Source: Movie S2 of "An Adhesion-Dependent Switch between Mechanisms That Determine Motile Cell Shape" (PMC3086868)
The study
The authors culture epithelial keratocytes from scales of the Central American cichlid Hypsophrys nicaraguensis, replate them on glass coated with different densities of the integrin-binding peptide RGD, and film them to test how the adhesiveness of the surface relates to cell shape and movement.

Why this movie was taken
It is one of three example movies, one each for low, intermediate and high adhesion strength. This is the low-adhesion case: glass coated with 0.8 µg/ml PLL-PEG-RGD, with no drug treatment mentioned. It is a single panel showing a live cell in what appears to be phase contrast, the method the paper names for its live-cell shape imaging. There is no fluorescent marker; grey levels are optical contrast only. The movie plays at 30× real time. The methods give 5 s between frames for films of edge dynamics, but the caption does not state the interval for this file. No clock or scale bar is visible; frames are 256 by 256 pixels.

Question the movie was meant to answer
What shape does a keratocyte have on a weakly adhesive surface, and how do its edges and position change over time?

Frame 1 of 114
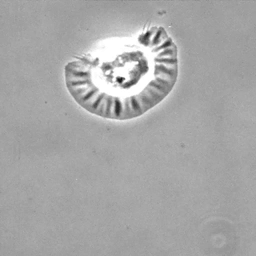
The cell is a single fish keratocyte, an epithelial cell specialised for fast crawling, and it is already polarised. A thin lamellipodium wraps as a crescent around the front and sides of a thick, rounded cell body that holds the nucleus and organelles, and the body is left uncovered at the rear.

In keratocytes generally, actin polymerises along the leading edge and pushes the membrane outward, integrins couple the actin network to the substrate, and myosin II contracts the network toward the rear, helping to detach the trailing edge and carry the body forward. Membrane tension links front and rear. Sparse RGD gives integrins few ligands, so the movie tests how this machinery shapes and moves the cell when its grip is weak.

Here the leading edge is smooth and rounded, and the cell is compact rather than stretched into a wide fan. Fine fibres trail from both rear corners, probably retraction fibres left where adhesions are letting go, which suggests recent forward movement, though one frame cannot show it. Dark radial bands cross the lamellipodium, marking optically thicker strips. They are probably folds or ridges in a sheet that is loosely held down and pulled inward by contraction, but dense actin ribs could look similar.

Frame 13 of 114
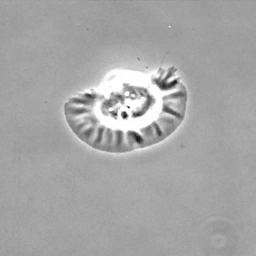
The keratocyte is crawling steadily with its lamellipodium leading. Front and cell body advance by nearly the same distance, more than a third of the cell's front-to-back length, while a retraction fibre left behind marks a fixed point on the glass. This confirms the polarity inferred earlier and shows that even sparse RGD gives enough grip for sustained movement. Actin assembly at the front is probably balanced by myosin-driven retraction behind. The cell is also already turning: its path points toward one wing relative to the crescent's axis, and the crescent rotates about 10 degrees that way.

Release at the rear is less even. A long retraction fibre stretches from one corner and is gone by the end, while the opposite wing is drawn forward and crumples into a frayed, dark tuft, leaving the crescent slightly wider. Weakly held sheet at that corner is probably buckling as it detaches.

The radial bands rearrange within a few frames, and some stay with the advancing cell. That favours changeable folds over fixed ribs, though growing actin bundles remain possible. One new band meets a shallow dent in the front, perhaps where protrusion is locally slower.

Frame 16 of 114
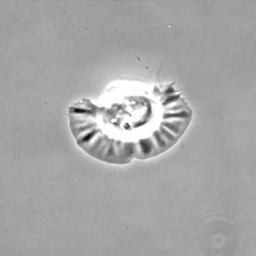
The keratocyte keeps its crawling speed matched from front to rear: leading edge, cell body and rear each advance by about one eighth of cell length, with a slight sideways drift and almost no change in width. Protrusion and retraction therefore remain coupled despite the weak grip.

Rear release stays piecemeal. The crumpled tuft at one corner is pulled forward and shrinks, while the ragged edge spreads along the adjoining wing. A retraction fibre there keeps its tip fixed on the glass as the cell moves away, then in the last frame the tip jumps to a point nearer the cell while the fibre itself remains. Its outermost attachment probably let go, leaving a nearer one to hold it. The opposite corner also becomes ragged, so detachment now disturbs both wings.

At the front, the shallow dent sharpens into a notch beside a broadening dark band. The notch still moves forward, so protrusion there lags slightly rather than stopping. Local folding or weaker attachment could explain this, as could locally slower actin assembly. The bands' continuing darkening and rearrangement again fits changeable folds.

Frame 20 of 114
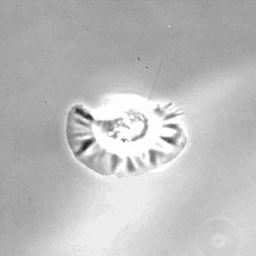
The keratocyte keeps advancing at about the same pace, with leading edge and cell body again moving together by roughly one seventh of cell length, but its path now veers visibly toward one wing, and the crescent continues rotating that way by nearly 10 degrees. That wing's outer margin pushes outward and its ragged rear corner becomes smooth and rounded. The opposite wing pulls inward and forward, its rear fringe fraying into short fibres. Unequal protrusion and detachment on the two sides probably steer the cell.

The long retraction fibre lengthens as the cell leaves, its tip fixed throughout at the nearer point it reached earlier. Even sparse adhesions can evidently outlast the passing cell.

The leading-edge notch shifts toward the retracting wing and then fills, while a smaller dent appears on its other side, consistent with temporary, local lags in protrusion. Bands keep deepening and regrouping, again favouring folds, although uneven background brightening makes their final paling unreliable.

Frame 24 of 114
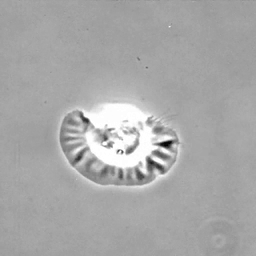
The keratocyte keeps veering, and its crescent rotates about another 10 degrees into the turn. Its cell body, leading edge and advancing wing move together forward and toward that wing, while the opposite wing pulls inward by a similar amount, so the cell's width barely changes. Outer protrusion on one side is therefore still matched by retraction on the other.

The retracting wing seems to resist at a few points. One band there condenses into a dark wedge ending at a small spike on the margin, probably where a surviving adhesion holds the membrane while contraction gathers the sheet behind it. Short, fine fibres trail from the rear fringe. The long retraction fibre vanishes within one frame and stays absent once the background is even again, so it was probably released or broken.

The earlier front dent smooths out, but a new step-like notch forms toward the retracting wing, where an oblique band meets the edge. Bands at the front split into narrower ones and the advancing wing's rear-corner band breaks up, again suggesting changeable folds, deepest on the retracting side.

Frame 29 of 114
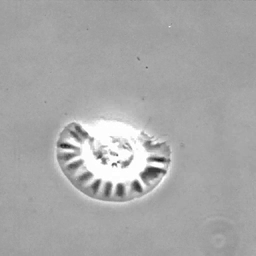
The keratocyte keeps crawling and veering, and its leading edge evens out. Front and cell body advance together by about one fifth of cell length. The retracting wing now pulls in several times as far as the other wing extends, so the cell narrows slightly. Retraction on that side may be doing more of the steering.

The step-like notch fills early, and the flattened front becomes a smooth arc, again suggesting that lagging patches catch up, with membrane tension perhaps helping to spread protrusion evenly.

The lamellipodium's bands become more regularly spaced. At the front they stop short of a smooth rim, whereas on the retracting wing they reach the margin. A newly assembled flat rim with buckling behind it would explain this, but actin density could contribute.

The dark wedge breaks up at once, so any anchor there was brief, while neighbouring bands merge into a broad patch nearer the front. The rear fringe's fine fibres lengthen, then largely disappear, leaving short, ragged tags, probably after their attachments released or broke.

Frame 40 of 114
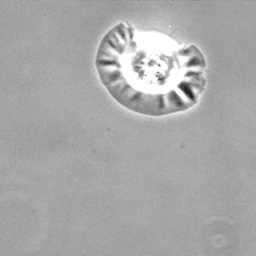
The keratocyte keeps crawling toward its advancing wing, with front and body moving together by more than a third of cell length before the stage is recentred near the end; the apparent backward jump is not cell movement. The crescent rotates about another 10 degrees toward that wing, so reorientation goes on together with the veer.

The retracting wing is the unstable side. A fibre stays anchored behind it while the margin splits into a rear flap and a forward lobe, then the fibre vanishes, the gap closes, and the rear corner ends rounded and re-expanded. Contraction against a few persistent adhesions probably tore or folded the sheet locally, and renewed protrusion filled it. This fibre is newly drawn out from the fraying margin, with its end at a fresh site, so the wing keeps making new tethers as older ones fail.

A front notch again forms beside a dark band and fills. Bands fade across much of the front but deepen on the retracting wing, so their regular spacing was temporary, as expected for folds under uneven tension. The other rear corner now frays too.

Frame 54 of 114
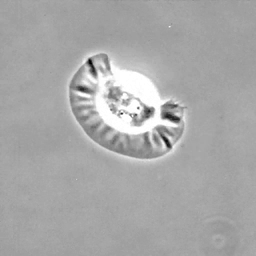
The keratocyte keeps its pace and its turn: front and body advance together by about half a cell length, while the crescent rotates roughly 15 degrees further toward the advancing wing, until its axis nearly matches its path. Its polarity axis is therefore turning with its path, rather than the cell merely sliding sideways. The leading edge stays mostly a smooth arc.

The retracting wing fails again. Its recently re-expanded rear corner splits from the forward sheet, collapses into a dark tuft against the body, and is absorbed. The sheet ahead rounds up briefly as the new corner, then frays, leaving a ragged margin with short fibres. So each repair is temporary; contraction probably again overcomes the few attachments there.

The advancing wing's rear corner frays less destructively: it smooths, frays and trails a fine fibre, then rounds up within a few frames. This suggests repeated local attachment and release. The deepest bands still lie mainly on the retracting wing, but one now condenses near the smoothed corner too, consistent with sheet gathering after release, though dense actin remains possible.

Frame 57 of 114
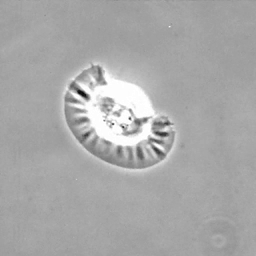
The keratocyte holds its speed, with leading edge and cell body again advancing together by about one seventh of cell length, but now both wings are drawn in and the cell narrows slightly. The failing side has switched. The advancing wing's rounded rear corner frays, then its last band and margin collapse into dark tufts that merge into a smaller, ragged corner with a few short fibres. My earlier view that this corner frays less destructively was therefore too strong. Sparse attachments probably let it go unevenly while contraction gathered the loose sheet.

The retracting wing repairs itself meanwhile: its cleft closes, a brief notch beside a dark band fills, and its coarse bands divide into narrower ones, leaving a smooth outer margin but a frayed tip. Tension has probably spread more evenly there.

Ahead of the collapsed corner, a band darkens and advances less than the cell, so it slips rearward along the wing. Partly anchored sheet or rearward-flowing actin could explain this lag. Bands also sharpen across the front behind a smooth rim, again consistent with buckling.

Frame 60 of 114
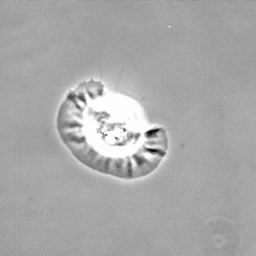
The keratocyte keeps its pace, with front and cell body advancing together by about one seventh of cell length, but both wings now fail at the rear as the cell narrows slightly. The advancing wing's collapsed corner re-expands into a scalloped flap, set off from the forward sheet by a notch. The dark band there lags the cell, then breaks into narrower strips at that notch, probably because sheet held by a few anchors buckled. Two long retraction fibres stretch behind that corner and the adjacent body, showing attachments that still hold.

On the retracting wing, the frayed tip gathers into one dark wedge against the body and its outer margin smooths, leaving a fine fibre. Contraction has probably swept in sheet that came loose, so the earlier repair was again partial.

The front becomes gently wavy. One band reaches the margin at a blunt bulge rather than a dent, which weakens my link between bands and lagging protrusion; a fold or an actin-rich rib could do this.

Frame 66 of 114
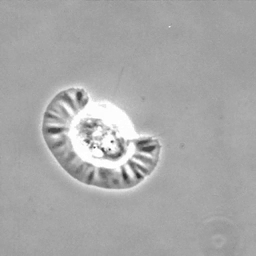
The keratocyte keeps its pace, with front and cell body advancing together by about one fifth of cell length, and the advancing wing turns its failed corner back into smooth lamellipodium. The scalloped flap first collapses into frayed strips and a small piece seems to be drawn toward the body. The notch closes and the fringe smooths into a rounded lobe. Contraction probably cleared the poorly attached sheet before protrusion rebuilt the margin. The fibre beside that corner soon disappears, whereas the one behind the body keeps its tip fixed and lengthens, so attachments fail independently.

The retracting wing's dark wedge spreads at once into a scalloped flap with narrower bands. Two of these thicken again by the end beside a ragged corner, so gathering there is quickly reversible.

At the front, the bulge blends into a smooth arc while its band withdraws from the margin and fades. Such rapid remodelling favours a fold over a stable actin rib, though an actin-rich rib could also disassemble.

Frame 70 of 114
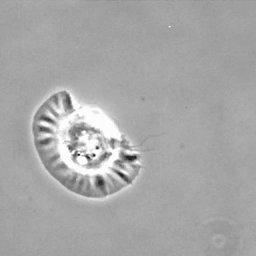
The keratocyte keeps its pace, with front and cell body advancing by roughly one fifth of cell length, but it swerves as its retracting wing collapses again: the path swings about 25 degrees toward the advancing wing and the crescent rotates about 10 degrees the same way. The two thick bands on the retracting wing merge into one dark streak beside a fraying margin. The rear sheet then breaks into ragged strips and gathers into a tuft against the body. This wing pulls in nearly twice as far as the opposite flank extends, narrowing the cell. Contraction has probably pulled loose sheet in toward the few points still attached, and losing grip on one side may help swing the cell toward the other.

Some attachments do survive: a kinked fibre keeps its tip fixed on the glass while lengthening, and a second fibre appears beside it. The kink suggests slack or another anchor along its length. The earlier fibre behind the body vanishes at once, probably having let go.

The advancing wing's rebuilt corner also frays, sheds its dark tuft toward the body, and ends shorter but smooth, so that repair was partial. Meanwhile the front stays a nearly smooth arc as its bands regroup, so failure at the rear does not visibly interrupt protrusion.

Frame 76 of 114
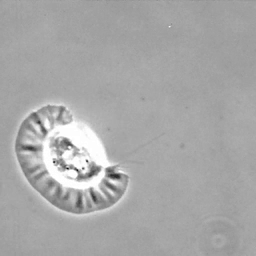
The keratocyte keeps its pace, with front and cell body advancing together by about a quarter of cell length, and the narrowing stops as both wings rebuild. On the retracting wing, the tuft is drawn into the body and disappears, while the ragged sheet ahead of it becomes a smooth, rounded margin with a short fringe at its rear. Contraction probably clears the detached material while protrusion restores the rest.

The kinked fibre straightens within about two frames, with its far tip still fixed on the glass. A taut tether that loses slack or a side anchor would behave this way. Its neighbour vanishes, and another with a nearer tip appears, so tethers form and fail separately.

The advancing wing's corner loses its dark band, then spreads rearward as a pale, scalloped lobe, as if gathered sheet were flattening out. Ahead of it, a band darkens into a wedge reaching the margin, then thins; another near the retracting wing does the same and breaks up. Such brief condensations again favour folds, although local actin bundling remains possible.

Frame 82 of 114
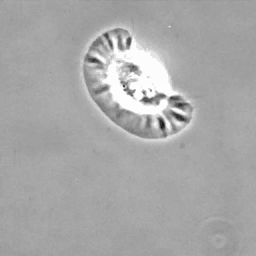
The keratocyte keeps crawling at its earlier pace, with front and body advancing together by about a quarter of cell length before the stage is recentred at the end. Its path now runs almost along the crescent's axis, so the sideways veer has largely settled, and the crescent broadens to about 1.6 times as wide as long.

Both wings still clear loose sheet at the rear. On the retracting wing, two bands gather into a dark tuft that peaks midway, then divides into narrower strips as the corner ends short and rounded. The long fibre keeps its tip fixed before vanishing, so the tuft probably formed while contraction pulled against the last anchors. The advancing wing's pale lobe shrinks to a dark-edged corner, then smooths.

Bands fade across the mid-front but deepen toward the retracting wing, where one meets the margin, suggesting locally uneven compression, though actin bundling remains possible.

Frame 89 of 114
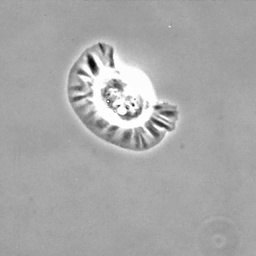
The keratocyte holds its pace and course, with front and body advancing together by about a quarter of cell length along the crescent's axis, but its lamellipodium buckles more widely and the retracting wing draws in, narrowing the cell. Bands return across the mid-front, where the sheet had smoothed out, and become sharper on both wings. Rearward pull probably now exceeds what sparse attachments can resist across most of the sheet.

Three bands condense at nearly the same time. One at mid-front sharpens into a streak notching the leading edge, then withdraws toward the body and fades as the margin closes smoothly. Inward-drawn actin probably sweeps a fold out while protrusion fills the gap. The band near the retracting wing also cuts to the margin before breaking up, leaving a step between the smooth front and a ragged, lagging tip. On the advancing wing, a wedge touching the margin darkens and then draws inward. Their brief lives favour folds, though transient actin bundles remain possible.

The advancing wing's rear corner gathers into a dark tuft, then splits into strips and ends angular, while the opposite corner's tuft divides into narrow bands.

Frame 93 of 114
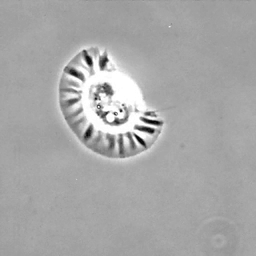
The keratocyte holds its pace, with front and body advancing together by roughly one seventh of cell length, but the path tilts slightly toward the advancing wing again as the retracting wing draws in. There the step closes into a smooth margin and the ragged tip narrows. A long fibre is left with its far end near the tip's former position, so a few attachments there evidently outlast the sheet.

Bands deepen on both wings. One beside the retracting wing sharpens to the margin yet barely shifts relative to the glass as the cell passes, so it slips from front toward flank. Bands on the advancing wing also lag the body. Rearward flow of lamellipodial actin is low in migrating keratocytes (PMC2535565), so the network stays nearly still on the glass while the cell moves past, and these bands may ride in it, whether as folds or bundles. Weak grip could let that network slip more, since disengaged adhesions allow actin to slide (PMC5039689).

A diffuse mid-front patch also condenses into a dark band, while the advancing wing's rear strips merge into a tuft with a frayed edge, probably gathered by contraction.

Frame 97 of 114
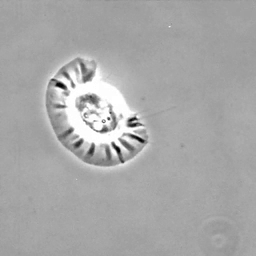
The keratocyte holds its pace, with front and body advancing together by roughly one sixth of cell length, while both rear corners are replaced by sheet from farther forward. On the advancing wing, the old tuft frays and disappears toward the body. The neighbouring dark band, left behind as the front moves on, becomes the new corner, condenses against the body, then spreads into a pale, scalloped lobe. Another band slips rearward as a new one sharpens at the margin ahead. This supports bands riding in a lamellipodial network that the cell advances past, with contraction probably gathering them at the rear.

The retracting wing's two rear bands converge, trail a ragged spike, then shrink into a compact tuft set off from the smoother sheet ahead. The long fibre's far end stays fixed as it lengthens, so that attachment still holds.

Near this wing, a band darkens to a slightly dented margin and persists through the interval; a fold or actin bundle could do this. The mid-front's dark band fades instead.

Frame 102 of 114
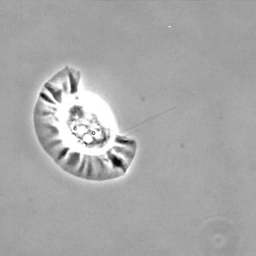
The keratocyte holds its pace, with front and body advancing together by about one fifth of cell length, while both rear corners turn over again. On the retracting wing, the tuft frays into strips and disappears toward the body. The next band forward sharpens to the margin, becomes the new fringed corner, then ends in a smoother, angular one. This repeats the earlier replacement on the advancing wing. The long fibre outlasts the tuft: its far end stays fixed while its root moves in with the receding corner, so one attachment survives collapse of the sheet around it.

The persistent band ahead darkens into a wedge at an angular point on the margin, then pulls partly inward as a compact clump, lagging the body throughout. Contraction probably gathers a fold against a local anchor, though bundled actin remains possible.

On the advancing wing, the pale lobe splits into strips, frays and narrows to a dark-banded tip. A band ahead briefly marks a step in the margin, then breaks up as the edge evens out.

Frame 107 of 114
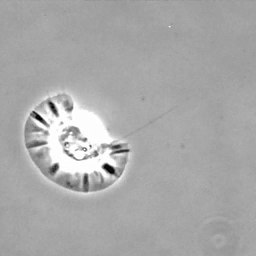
The keratocyte keeps crawling, with front and body advancing together by about one fifth of cell length, but its steering starts to reverse. The wing I have called advancing now pulls in most, narrowing the cell and tilting its crescent and path slightly toward the opposite wing. Those wing names no longer describe the motion.

On the formerly advancing wing, the rear bands converge into a wedge against the body. The tip then collapses into a ragged tuft trailing fine fibres, and sheet from farther forward replaces it as a rounded lobe. Contraction probably cleared sheet that its few attachments could not hold.

On the opposite wing, the dark clump lengthens to the angular point, then withdraws as the margin rounds. It now nearly keeps pace with the body, so any anchor there has probably weakened. The corner behind frays into thin streaks, yet the long fibre's far end stays fixed.

Across the front, many narrow bands give way to fewer, darker ones, probably merging folds, though actin bundling remains possible.

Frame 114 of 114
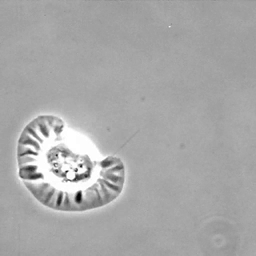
The keratocyte holds its pace, with front and body advancing together by about a quarter of cell length. Its path stays tilted toward the wing bearing the long fibre. That flank extends while the other draws in slightly, so the narrowing stops.

Both wings rebuild after renewed condensation. On each, a band blackens and meets the margin at a sharp point, then loosens or breaks into narrower bands. The formerly advancing wing's frayed corner sheds a strand over the body, and both wings end as smooth, rounded lobes. Contraction probably clears loose sheet before protrusion refills the margin; actin bundling remains possible.

The long fibre shortens abruptly, then holds a nearer end fixed. Its outer part probably broke or detached, leaving an anchor along its length.

The mid-front band withdraws from the margin, while a new angular point forms beside a paired band nearer the formerly advancing wing. Across the movie, weak grip thus supports a compact crescent with steady protrusion but repeatedly failing and rebuilding rear corners; the comparison with stronger adhesion lies outside this movie.

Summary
This keratocyte crawls by extending a thin lamellipodium around a thick cell body. In keratocytes generally, actin assembly pushes the front outward while myosin contraction and adhesion release bring in the rear. Times here assume the methods' 5 s interval, which is unconfirmed for this file, and leave out six repeated frames.

The cell advances roughly four body lengths in 107 real steps (about 8.9 min), allowing for stage recentring at frames 40 and 82. Front and body stay matched throughout. The crescent turns toward one wing from the start, by about 60 degrees up to frame 54 (4.2 min), with its path usually pointing ahead of its axis; it turns about 15 degrees more, unevenly, by frame 93 (7.3 min). From about frame 103 (8.1 min) path and crescent swing partly back.

The rear corners repeatedly fray, gather into tufts, and are replaced by smooth sheet, probably because contraction overcomes sparse attachments. A few attachments outlast the sheet and leave retraction fibres. Dark radial bands, probably folds, form and dissolve throughout, and some slip from front to flank.

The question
On this weakly adhesive surface, the cell is a compact, rounded crescent about 1.3 to 1.6 times as wide as long, with its body exposed at the rear. The leading edge is mostly a smooth arc; notches and angular points appear but usually fill within a few frames. The rear corners are much less stable, repeatedly collapsing and rebuilding. Position changes steadily along a curving path, with little stalling.

The movie answers the question clearly for this cell: frames 1, 29, 66, 89 and 114 show the shape, and frames 54–76 and 93–107 show corner turnover. It answers only partly for low adhesion in general, with one cell and no scale bar. Two companion movies agree with it: the cell at intermediate adhesion is about twice as wide as long, and a cell crossing from a low- to an intermediate-adhesion strip widens while its coarse radial bands fade.

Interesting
1. Bands on both flanks move over the glass at only about a third of the body's speed, while those at the front move at about two-thirds, and some become the next rear corner (frames 89–102). They may be folds riding in an actin network that the cell passes. I am fairly confident of the lag, moderately confident they are folds. Band movement need not equal actin movement. Reflection interference imaging with labelled actin would separate sheet height from actin density and flow; blebbistatin would test contraction.

2. The rear corners fail repeatedly without visibly slowing the front (frames 54–76). Propulsion may depend little on corner attachment. The pattern is clear here, the mechanism a guess. Edge tracking with traction force and labelled paxillin, or local release of a corner, would test it.

3. The path usually points ahead of the crescent's axis while the cell turns, and the wing on the outside of the turn sometimes retracts more than the other extends (frames 24–29); a collapse of that wing coincides with a swerve away from it (frames 66–70). Unequal rear retraction may drive turns, but one cell gives low confidence, and changing wing lengths also affect the measured axis. In a mechanical model, contraction alone can make a lamellipodial cell turn when myosin gathers in a small region at the rear (PMC5705165). Timing both flanks across many cells, and inhibiting myosin on one side, would test this.

